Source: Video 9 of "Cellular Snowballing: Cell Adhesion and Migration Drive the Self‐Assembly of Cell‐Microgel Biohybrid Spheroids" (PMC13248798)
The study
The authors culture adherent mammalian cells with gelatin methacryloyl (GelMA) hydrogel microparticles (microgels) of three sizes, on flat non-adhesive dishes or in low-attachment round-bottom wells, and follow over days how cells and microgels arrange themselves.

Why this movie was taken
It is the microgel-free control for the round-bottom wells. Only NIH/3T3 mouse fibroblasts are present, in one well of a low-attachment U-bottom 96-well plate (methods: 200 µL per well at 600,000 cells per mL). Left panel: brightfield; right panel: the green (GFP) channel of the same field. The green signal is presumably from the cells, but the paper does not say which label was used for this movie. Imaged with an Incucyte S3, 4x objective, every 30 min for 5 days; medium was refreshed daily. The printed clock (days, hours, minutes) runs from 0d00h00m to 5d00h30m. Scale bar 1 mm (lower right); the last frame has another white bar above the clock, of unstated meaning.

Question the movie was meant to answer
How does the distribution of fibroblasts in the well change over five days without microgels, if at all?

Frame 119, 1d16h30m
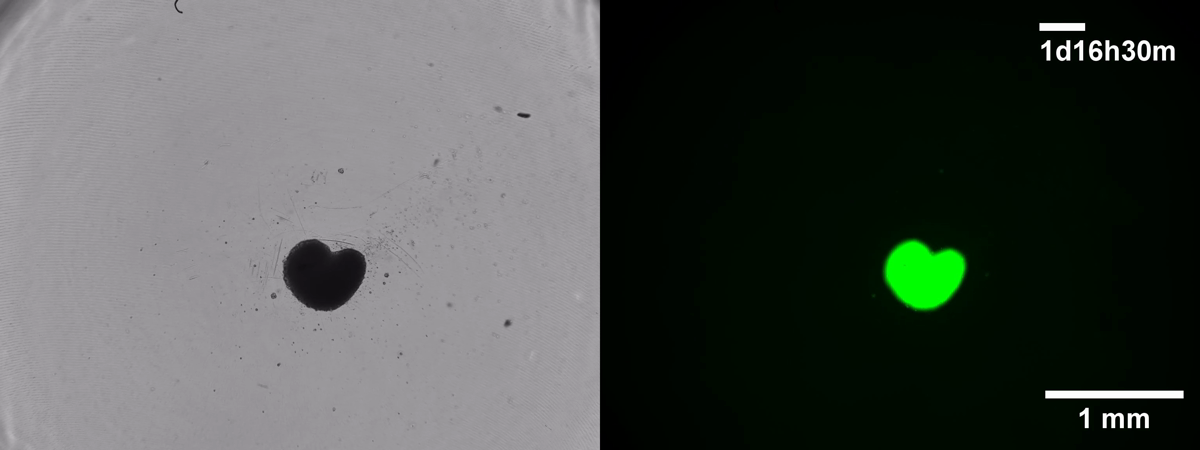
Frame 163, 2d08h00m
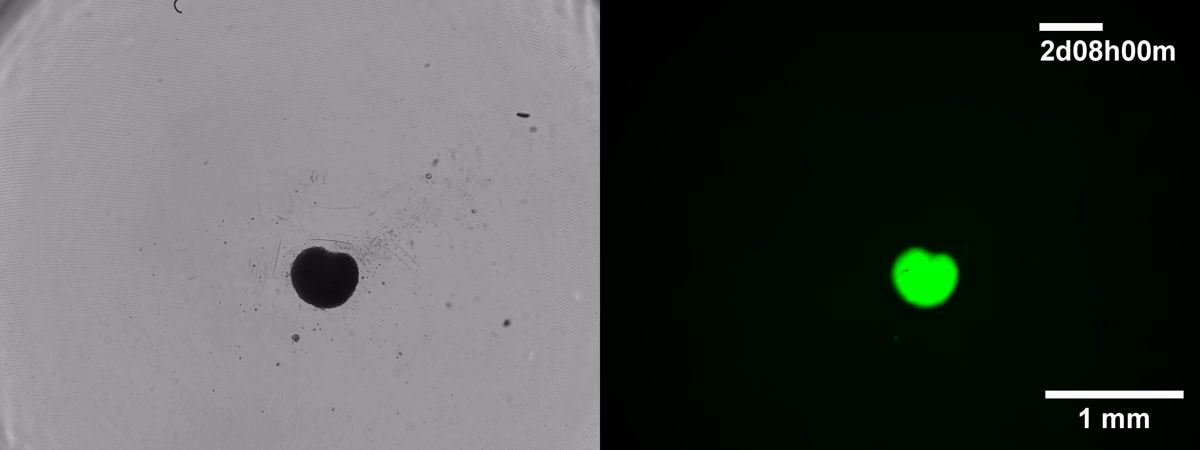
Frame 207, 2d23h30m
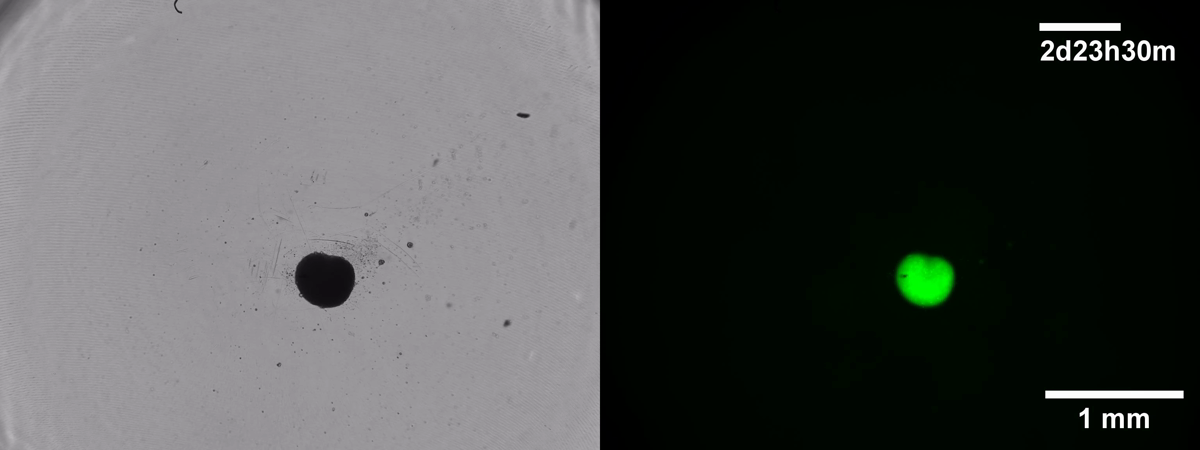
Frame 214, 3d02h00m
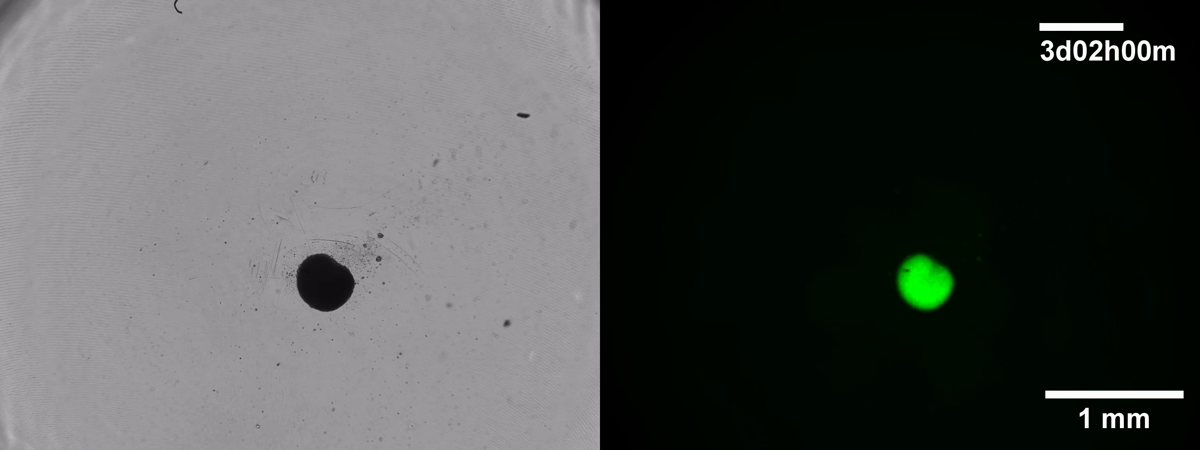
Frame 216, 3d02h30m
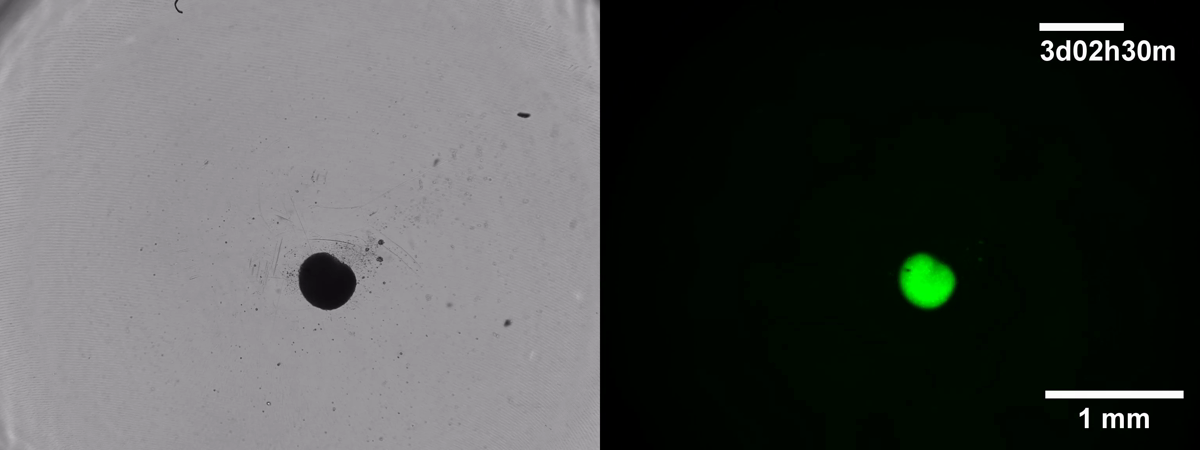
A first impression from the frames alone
Late stragglers travel about 1.5 mm toward the spheroid at near-crawling speed and do not slow where the floor flattens. Seen in frames: a small body, followed as probably the same object in sparse frames, moves on a nearly straight path toward the spheroid. It covers very roughly 1.5 mm between 2d03h00m and 2d23h30m, averaging about 1.2 µm per minute. The notes then measure about 1.5 and 1.8 µm per minute at 3d02h00m and 3d02h30m. Established: day-0 clumps slid at up to about 30 µm per minute, and gravity-driven sliding on a curved bottom should weaken as the slope flattens. Inference: steady or rising speed toward the flat bottom fits simple sliding poorly. Small groups may crawl on deposited matrix, follow a cue from the spheroid, be drawn by contracting matrix strands, or drift in weak convection. A small body dragging through adhesive contacts could also creep slowly, so sliding is not excluded.

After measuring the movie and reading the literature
Late cell clumps creep inward in stop-go steps
Small clumps of cells left on the wall of a round-bottom well keep creeping toward the main cell ball on the third day, in short inward jumps separated by long pauses, with no detected overall loss of speed as the wall flattens; why they move is not settled.

What moves these clumps was not tested: no fixed clumps, isolated beads or fast imaging exist here. What they do is clear. Four compact bodies, 34-53 µm across, were followed image by image down the upper-right wall, and all four ended nearer the spheroid. The path the first reader assembled from sparse frames belongs to one of them, which covered 1.67 mm net in 23 h at 1.21 µm per minute. Its approach does not depend detectably on distance (rank correlation -0.11, p=0.47), but the inner bins hold seven steps each and two other bodies were slower close in. 'Does not slow' is therefore shown for one of four.

The sparse frames hid the rhythm. The bodies sit still for up to hours and then jump; one waited about seven hours and moved about 0.7 mm in roughly two. On the slope after 20 h, 38 of 38 big steps by bodies that moved were inward; with every track included, 44 of 47. Video S6, a second well, gives 234 of 241 and 248 of 257, from all sides. There, speed while moving is constant and clumps move more often nearer the middle.

Near the spheroid, outward steps occur, but in only 4 of 15 tracks. One clump, checked by eye, travelled from 41 to 267 µm off the spheroid's edge and back on the same side, changing outline. At least one leg was not downhill, so gravity alone does not move it; a crawl and a fluid nudge both remain possible.

I favour weakly stuck or weakly crawling clumps steered by the slope (0.55). A rough estimate puts free sliding hundreds of times faster, so adhesion or cell activity must set the pace (inference). Two facts count against it: movement is not more frequent where the wall is steeper, and unfiltered S6 approach is lowest there. A pull from the spheroid (0.17) is therefore not excluded, since the spheroid sits near the lowest point. Shared disturbance (0.22) has weak support from correlated timing within wells, none between wells. Cell-free microgels stay put in S10, but they are packed.

The paper uses this movie as a spheroid-formation control. Figures 4, S12 and S18 show the main aggregates, not stragglers. The nearest known work is a microwell study that explains central gathering by random migration with a gravity bias but leaves out whole-clump motion (PMC5003351). What remains new is a small set of tracks: a modest instance of a familiar process.

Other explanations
1. Attraction to the spheroid (released cue, fibres, traction), 0.17, raised after checking. For: inward direction; no overall slowing; more frequent movement closer in, in S6. Against: the spheroid sits near the well bottom, so direction does not discriminate; B and C slow near it; one clump moved away from it; no strand was seen joining A or C to it. S6 tracks converge at (237,330) px, sd 7-8, against aggregate centroid (258,308), a hint of a fixed floor point, but sampling is uneven; S9 convergence (255,376), sd 24-27, n=10, decides nothing.
2. External disturbance (medium change, vibration, convection) as the main mover, 0.22. For: A-B, A-C, B-C step correlations 0.33-0.39, circular-shift p 0.02-0.04, uncorrected for five pairs; S6 synchrony ratio 1.38, p 0.016; could also explain the out-and-back clump. Against: A-D and B-D are negative (-0.44, -0.15; D has 12 steps); earlier speed correlations before cutting swaps were mostly not significant; S9 automatic synchrony ratio 1.13, p 0.28; cross-well r 0.07 (n=30); debris stays fixed.
3. Frictional sliding with speed proportional to slope, 0.04: pauses and a flat profile disfavour it, though B and C lean that way.
4. Joined objects, drift, repeated frames, 0.02: excluded for A.

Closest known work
Nearest: PMC5003351 (opened). Huh-7.5 cells in hemispherical low-adhesion microwells; seemingly random migration, clusters merging at the well centre over days, gravity modelled as fewer upward jumps. Same: random steps biased downhill explain central gathering. Differs: 500 µm wells, no clump tracks, simulation omits movement of whole aggregates.
PMC7787963 (opened): mouse fibroblast motility on non-adhesive flat plates depends on PKN2; without it cells rarely aggregate on flat plates but do form initial aggregates in U-bottom wells. Differs: velocity from the first hour only, no late clumps, no speed against slope.
PMC6023212 (opened): says concave wells let gravity influence horizontal cell movement and avoids it with flat microwells; no clump tracking.
PMC3422298 (abstract only): migration-dependent aggregation on a substrate.
Left as new: step-by-step tracks of late clumps on a U-bottom wall showing pauses and nearly one-way steps. Not found in six searches, which is a limited search.

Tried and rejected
First linking joined C and D to B near the spheroid; those parts were cut. One long script returned nothing and was split. The automatic tracker accepts at most about 4.4 µm/min between consecutive images, so it misses fast steps and is unreliable in the crowded first 12 h; day-0 matching shows a mix of near-still and fast clumps (some 9-31 µm/min approach) but contains false links, so it is not used as evidence. My earlier claim that S6 steps lose their bias in the middle is withdrawn: those tracks lie on the aggregate. The claim of two-way steps near the bottom is narrowed to 4 of 15 tracks plus one clump checked by eye. The filter for moving bodies was removed as a test; the inward bias held (44:3 and 248:9) but equal approach at all distances in S6 became weaker. Packed microgels in S10 moved a median of 1-5 µm between frame 100 and other frames. Steps of A-D do not correlate significantly with spheroid motion.

